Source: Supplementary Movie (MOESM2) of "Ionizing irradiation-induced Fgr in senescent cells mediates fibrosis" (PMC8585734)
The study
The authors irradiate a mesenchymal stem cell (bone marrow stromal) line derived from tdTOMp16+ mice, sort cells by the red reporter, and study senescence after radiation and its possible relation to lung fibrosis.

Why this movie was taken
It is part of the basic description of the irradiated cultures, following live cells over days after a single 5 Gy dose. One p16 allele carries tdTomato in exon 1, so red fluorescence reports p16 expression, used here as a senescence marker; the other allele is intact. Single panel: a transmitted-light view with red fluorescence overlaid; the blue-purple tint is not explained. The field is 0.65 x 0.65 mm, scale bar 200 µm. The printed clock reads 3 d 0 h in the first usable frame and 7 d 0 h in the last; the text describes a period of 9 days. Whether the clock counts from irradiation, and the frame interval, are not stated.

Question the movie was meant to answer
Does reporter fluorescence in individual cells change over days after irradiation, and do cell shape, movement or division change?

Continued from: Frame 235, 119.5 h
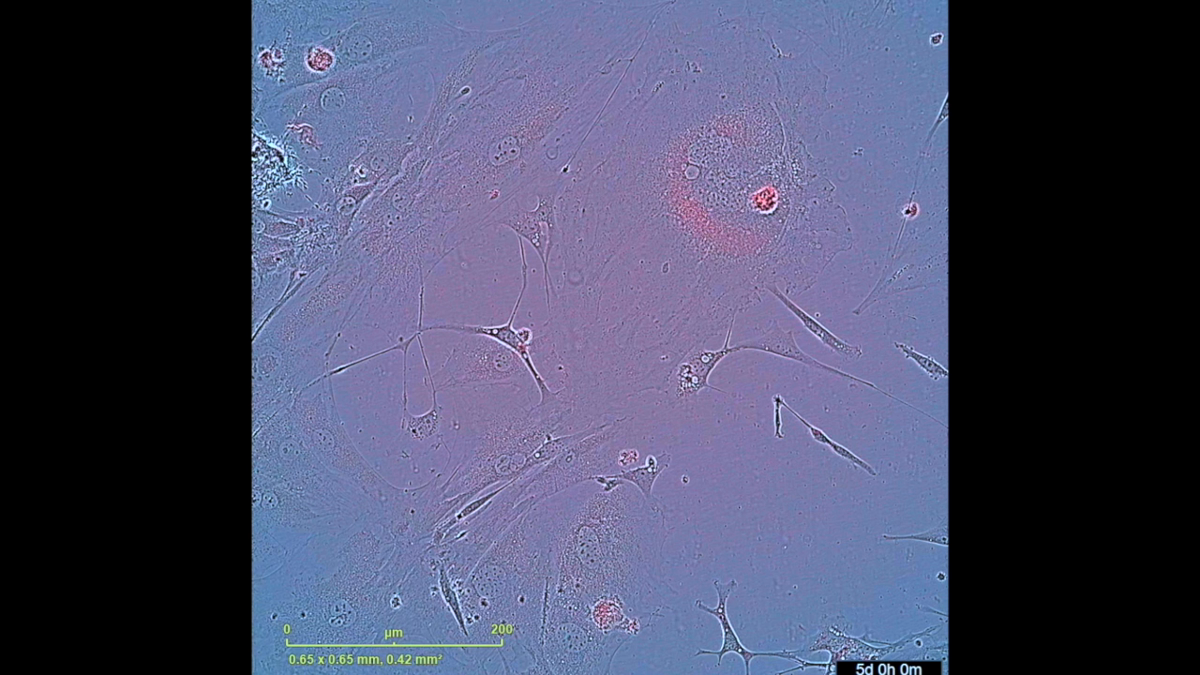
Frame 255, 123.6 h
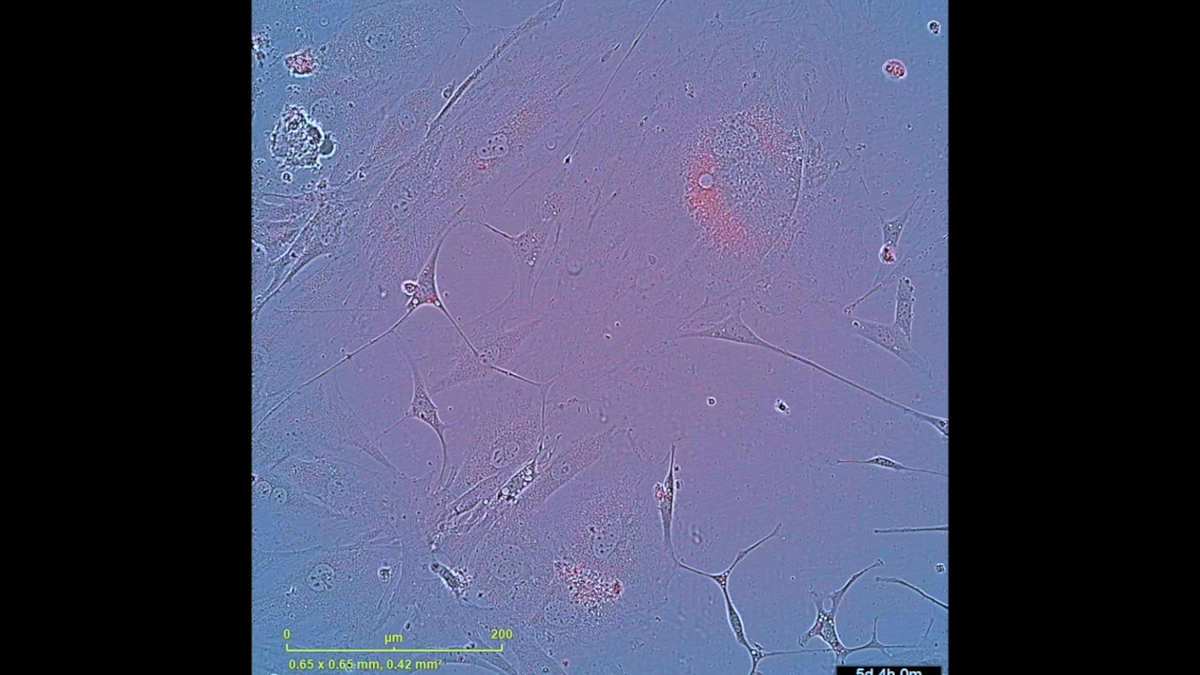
Motility and debris turnover dominate this interval, and no cell clearly divides. The red-granular cell crawls roughly 80 µm back toward the sheet by 5 d 2 h, then pulls into a three-cornered shape between long processes. Its red granules and a small attached refractile body travel with it, again without clear gain. A vacuolated cell, probably the one beside the giant cell at 5 d 0 h, also seems to have crossed open substrate to the lower cells, so vacuolation has not stopped movement.

The giant cell's nuclear region is free of the red clump by 5 d 2 h, while the perinuclear crescent remains, so that signal is distinct from the debris. By 5 d 4 h it is more concentrated on one flank, as redistribution would produce, but with the clump gone the cell's summed red is still between two and three times its day 3 level, so the cell has truly gained signal.

The ragged red mass breaks into granules over the lower flat cell. That cell may be engulfing them, which could make it red without p16 induction. The rough mass in the sheet now bears a smooth blister, favouring a dying or dead cell.

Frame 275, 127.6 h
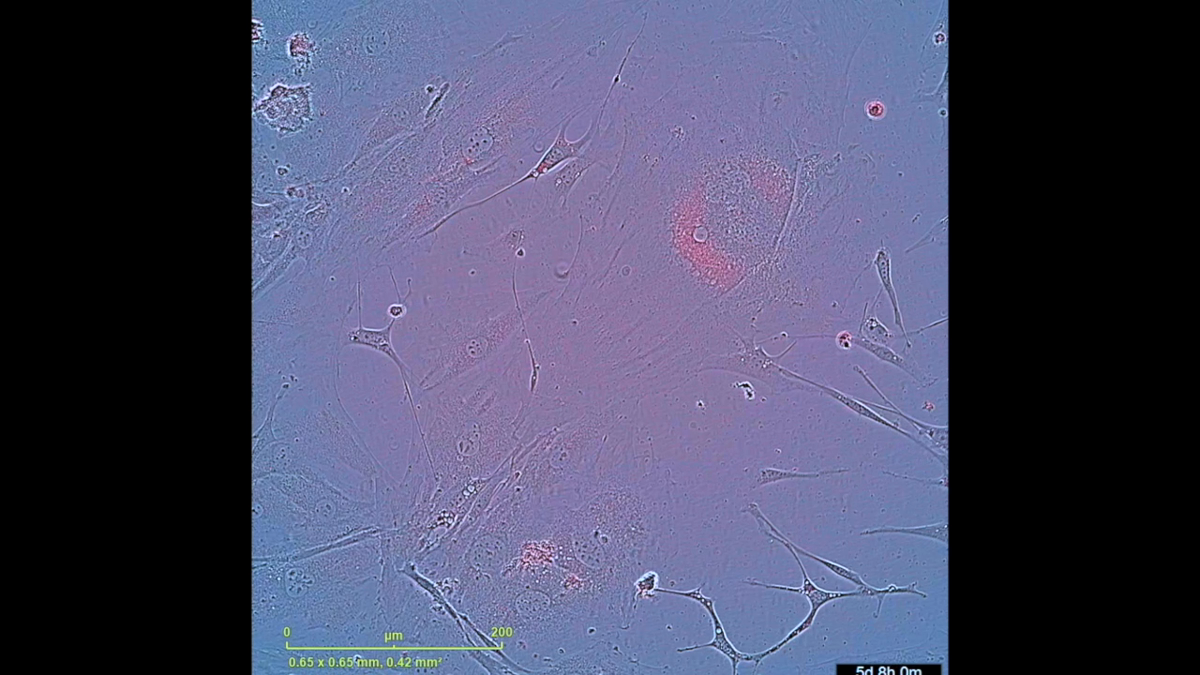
A flat cell in the sheet has almost certainly just divided, five days on the clock after a dose meant to stop it. Where the sheet was flat at 5 d 4 h, two smooth, refractile, similar bodies touch at a narrow junction at 5 d 6 h, as in late cytokinesis; by 5 d 8 h they are gone and flat granular cytoplasm with two nuclei lies near the site. This is the most direct division so far, though chromosomes are unresolved. Red flecks beside one nucleus may have been inherited.

The red-granular cell crawls roughly 180 µm deeper along the sheet in four hours, so its signal does not go with immobility. Its refractile companion is left beside another slender cell, so my note that it was attached was too strong.

The giant cell itself migrates, carrying its vacuole roughly 50 µm over the substrate in four hours with its nuclei clustered, so it is not immobilised by its size. Its flanking red arcs now sum to nearly three times the day 3 level. Red granules over the lower flat cells now lie as two patches near nuclei, compatible with engulfment. A debris-bearing spindle nearby may have rounded up.

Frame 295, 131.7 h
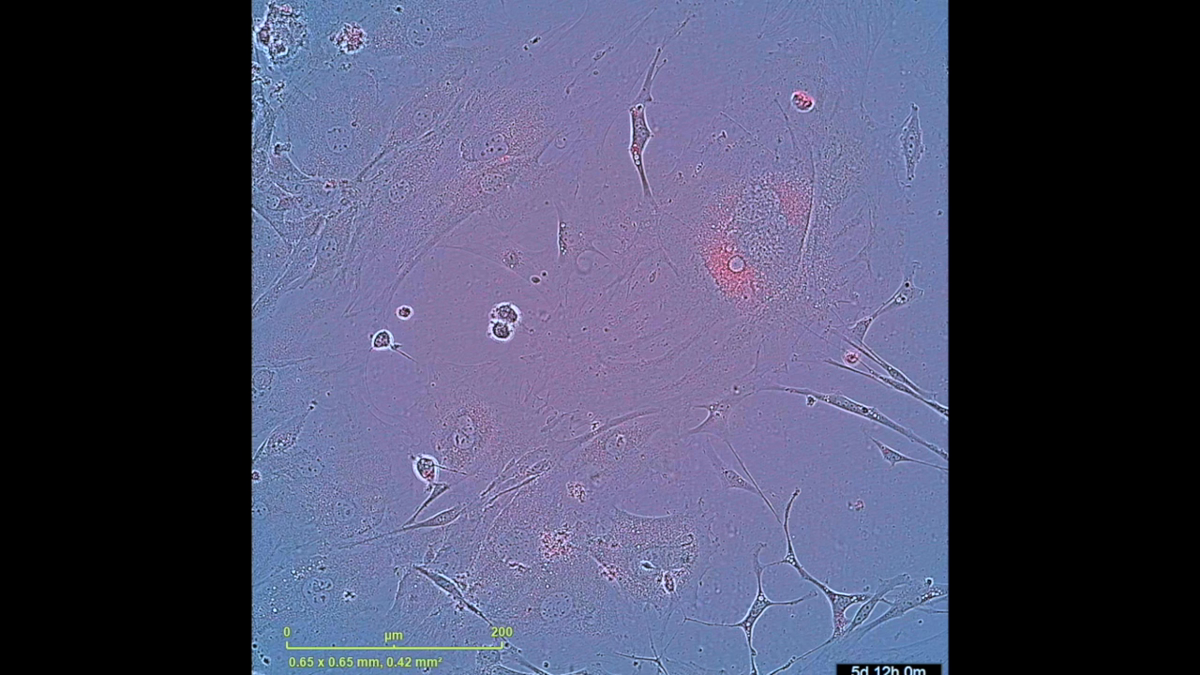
A flat, spread stromal cell has most likely gone through mitosis in this interval. At 5 d 10 h it still lies flat beside the sheet, with prominent nucleoli and faintly red granular cytoplasm; by 5 d 12 h two similar, touching refractile bodies occupy its site and the spread cell is gone. Late cytokinesis fits best, although their rough, granular outlines leave apoptotic fragmentation possible. If they are daughters, faint red signal did not mark permanent arrest.

The neighbouring three-cornered cell narrows to a spindle, then rounds up on a short process. A second round cell, containing red granules, appears near the vacuolated cell's former place. Either could be entering mitosis or dying.

The red-granular cell crawls roughly 60 µm onto open substrate, keeping its signal without clear gain. The giant cell moves about 40 µm, carrying its nuclei, a perinuclear vacuole and its red flanks together, so that signal is internal. Its summed red has climbed to about four times the day 3 level, which gathering cannot explain; new tdTomato or accumulating autofluorescent lysosomes can. Red granules over the lower flat cells have scattered further, consistent with debris being engulfed or dispersed.

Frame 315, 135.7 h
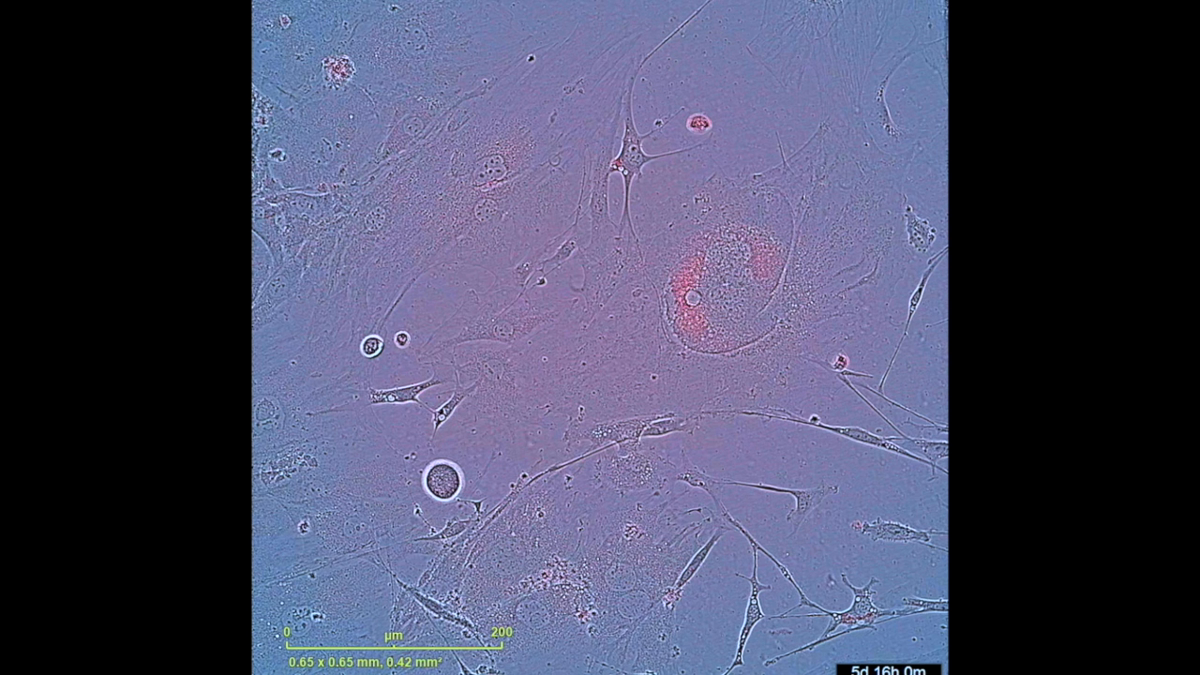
The refractile pair beside the sheet was most likely two daughters: by 5 d 14 h two flat, nucleated cells lie at its site, and both persist at 5 d 16 h, arguing against apoptotic fragmentation.

A binucleate flat cell, probably the one left by the long rounding on day 4, has now entered mitosis again or is detaching. Still spread at 5 d 14 h, it is gone two hours later, with a large, smooth sphere beside its site; division of two nuclei on one spindle could raise ploidy further. The round red-granular cell respreads by 5 d 14 h, and two slender vacuolated cells lie nearby at 5 d 16 h, although one may be its former neighbour. The smaller round cell stays round, either delayed or dying.

The giant cell shifts about 40 µm further over the substrate and gathers into a sharply rimmed dome. Its red crescent looks denser, which thickening alone would produce, but the summed red, which thickness should not change, remains about four times the day 3 level. The motile red-granular cell branches without clear gain, while a loose red body drifts roughly 100 µm.

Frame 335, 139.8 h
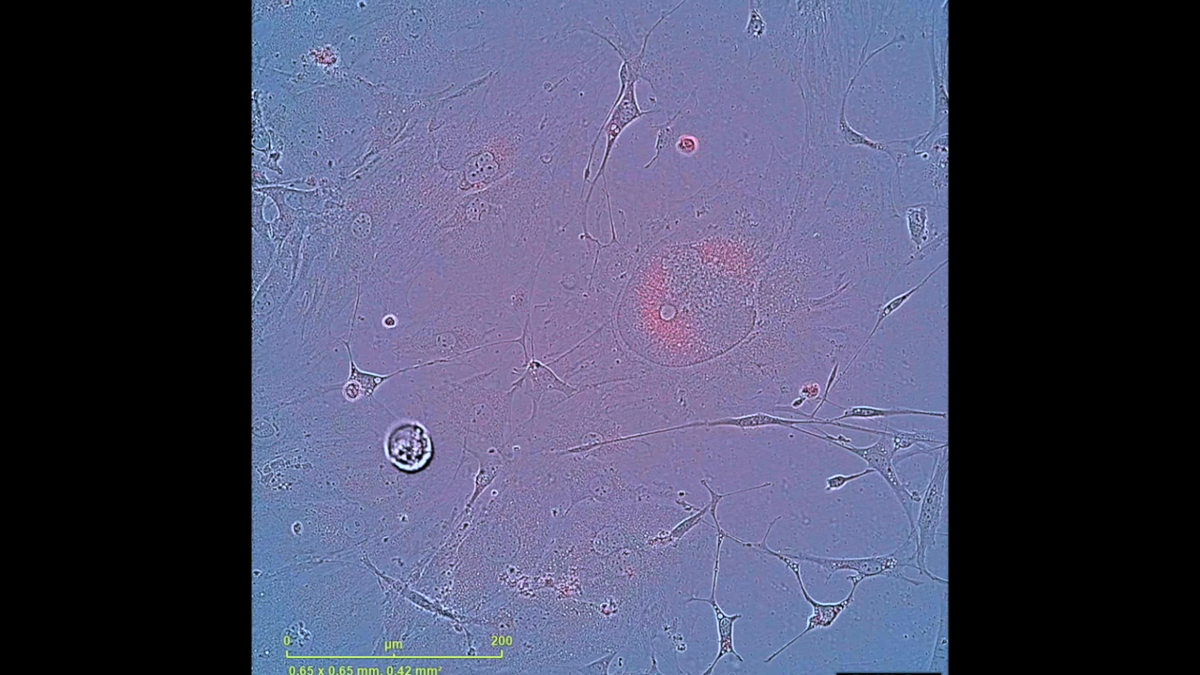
The large round cell that I read as entering mitosis now looks more likely to be failing. Smooth at 5 d 16 h, it is coarsely granular two hours later, and by 5 d 20 h its contents have clumped to one side of a clear space while it has shifted roughly 40 µm. Mitotic catastrophe followed by detachment and death would fit, but chromosomes are unresolved, and a delayed mitosis that later respreads is not excluded. The smaller round cell never visibly divides either: a granular, blebbed round body, probably the same cell, lies against a vacuolated slender cell at 5 d 18 h, suggesting death and perhaps the start of engulfment.

The giant cell respreads, its margin advancing beyond its nuclei and vacuole. Its red crescent becomes more diffuse and locally weaker while the summed red stays at about four times the day 3 level, so flattening has only spread out a gain made earlier.

The motile red-granular cell elongates and advances, trailing thin branches, without clear gain. Other slender cells remodel their contacts, but none clearly divides.

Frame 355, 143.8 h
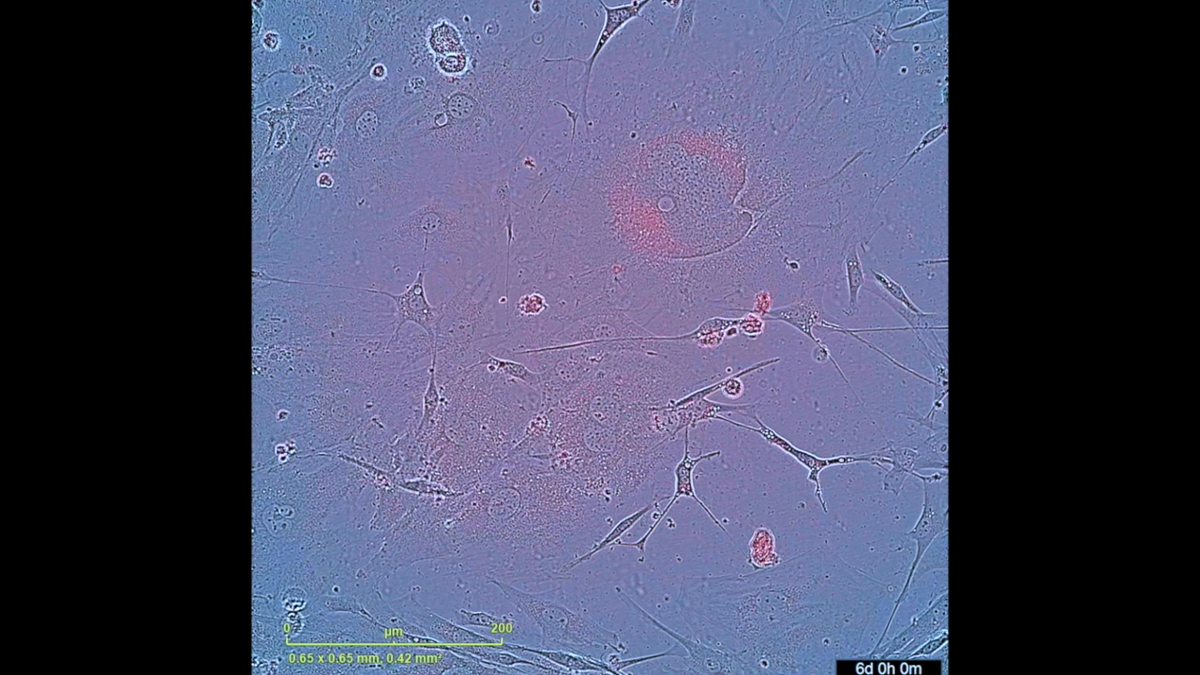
The large round cell has lost its hold on the substrate and is probably dying. It is cracked into several internal bodies and displaced roughly 130 µm relative to the sheet by 5 d 22 h, too far for a rounded cell without processes to crawl, and is not identifiable by 6 d 0 h, so respreading is now unlikely, though not excluded.

A flat cell with red perinuclear granules in the sheet is replaced by two touching refractile bodies at 5 d 22 h. They stay rough and unspread two hours later, which suits blebbing death or stalled cytokinesis better than ordinary division.

By 6 d 0 h the attached cells appear together about 120 µm away, giant cell and sheet nuclei alike. This is most simply the dish or viewed area being moved, not crawling, so it brings cells into view at one edge that have no history here. The giant cell's nuclei and paired red arcs persist at three to four times the day 3 total, and its rim is notched where a red body had touched. The lower flat cells look redder, but now lie nearer the central haze, so p16 induction is unproven. Several new red clumps are probably redistributed debris. The vacuolated cell no longer carries its round red companion, which was either dislodged or engulfed.

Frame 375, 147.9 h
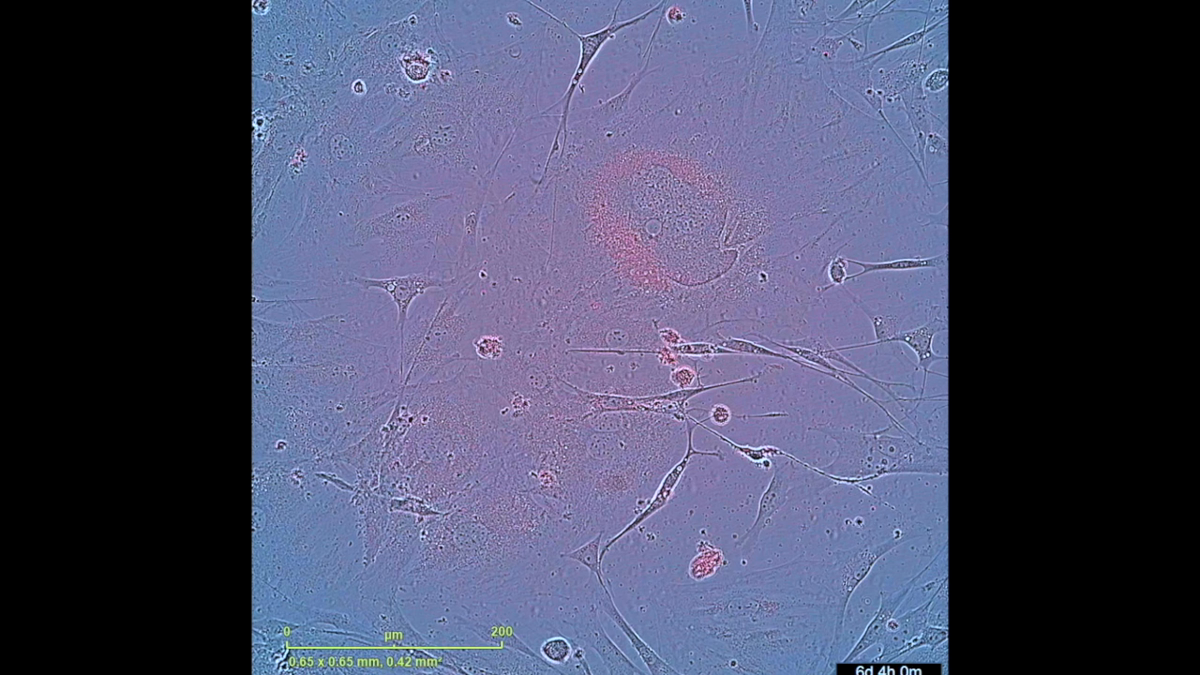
Death now looks more likely than division for the refractile pair in the sheet. The two touching bodies at 6 d 0 h shrink by 6 d 4 h to one smaller, blebbed body beside granules, with no flattening daughters. Near the field's lower edge a smooth, refractile sphere has newly appeared; it could be entering mitosis or detaching.

The slender cells stay contractile. A branched cell seems to shorten into a compact body by 6 d 2 h, then draws out into a spindle by 6 d 4 h; its red granules are most conspicuous when compact, as thickening would cause. A neighbour shrinks into a dense body on beaded processes, so it is retracting or injured. One rounded body becomes redder without spreading, perhaps autofluorescence of a dying cell rather than p16 induction.

The giant cell keeps its nuclei, vacuole and notch, moving little beyond the shift shared with its neighbours. Its paired red arcs now join into a broader crescent while the summed red holds at three to four times the day 3 level, so the accumulation has levelled off.

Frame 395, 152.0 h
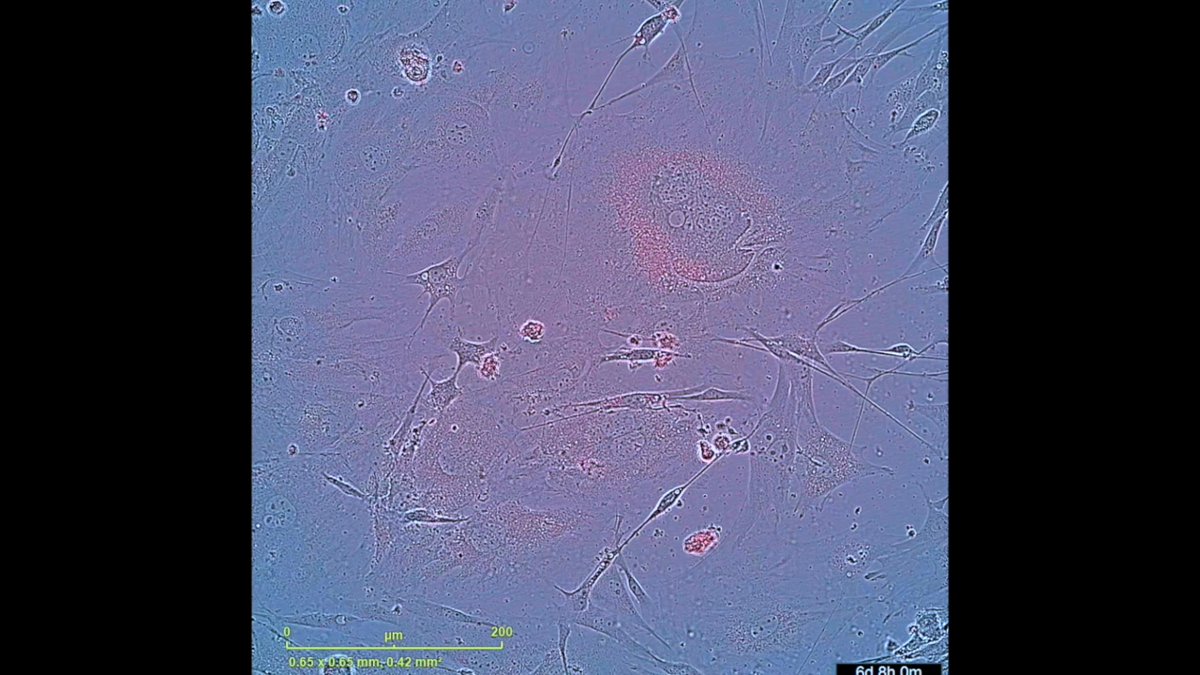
Cell division continues six days onto the clock: a flat cell in the sheet rounds into a smooth, refractile sphere by 6 d 6 h, and two similar flat, granular cells lie side by side at its site at 6 d 8 h. Mitosis and respreading fit best, though cleavage itself is unseen. The sphere near the lower edge has also gone, but no daughters can be assigned.

The dense cell on beaded processes has probably died rather than merely retracted. By 6 d 6 h it is replaced by scattered beads and a red clump, then by a knot of refractile bodies at a spindle's tip. The clump may instead be debris caught there, so its red does not show p16 induction.

A rounded body on another slender cell changes into a small angular form, suggesting respreading or partial collapse. Two broad cells now fan across the open substrate beside the slender strand.

The giant cell hardly moves over the substrate; its apparent displacement is shared with the whole field. Its crescent persists, slightly more diffuse, with the summed red level.

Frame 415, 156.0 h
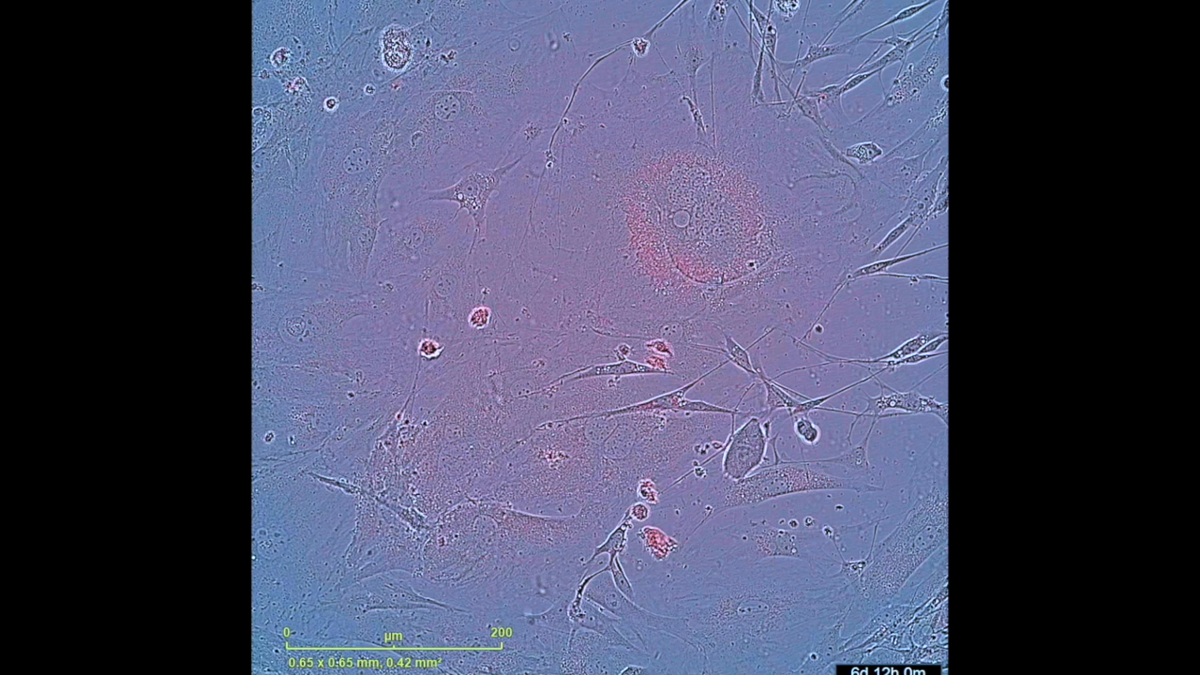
A broad, flat stromal cell beside the slender cells has probably begun mitotic rounding. Still spread at 6 d 10 h, with a large nucleus and prominent nucleoli, it is replaced at 6 d 12 h by a thick, sharply rimmed oval about 50 µm long. The texture inside could be condensing chromosomes, but they are not resolved, and contraction before detachment is also possible. A small refractile body has appeared nearby, either another rounded cell or a dying one.

The granular cell beside it narrows from a fan to an elongated body, and red granules now stand out in its cytoplasm. Narrowing concentrates existing signal, and engulfed debris is possible, so p16 induction is unproven.

A star-shaped cell crawls roughly 80 µm into the sheet, apparently shortening before re-extending its processes. The blebbed remnant of the refractile pair is a two-lobed, granular body that still has not spread, which favours a dead cell.

The giant cell keeps its nuclei and vacuole almost in place. Its margin becomes rounder, its notch closes to a thin seam, and its red crescent now nearly encircles the nuclei, as redistribution of a constant total would produce.

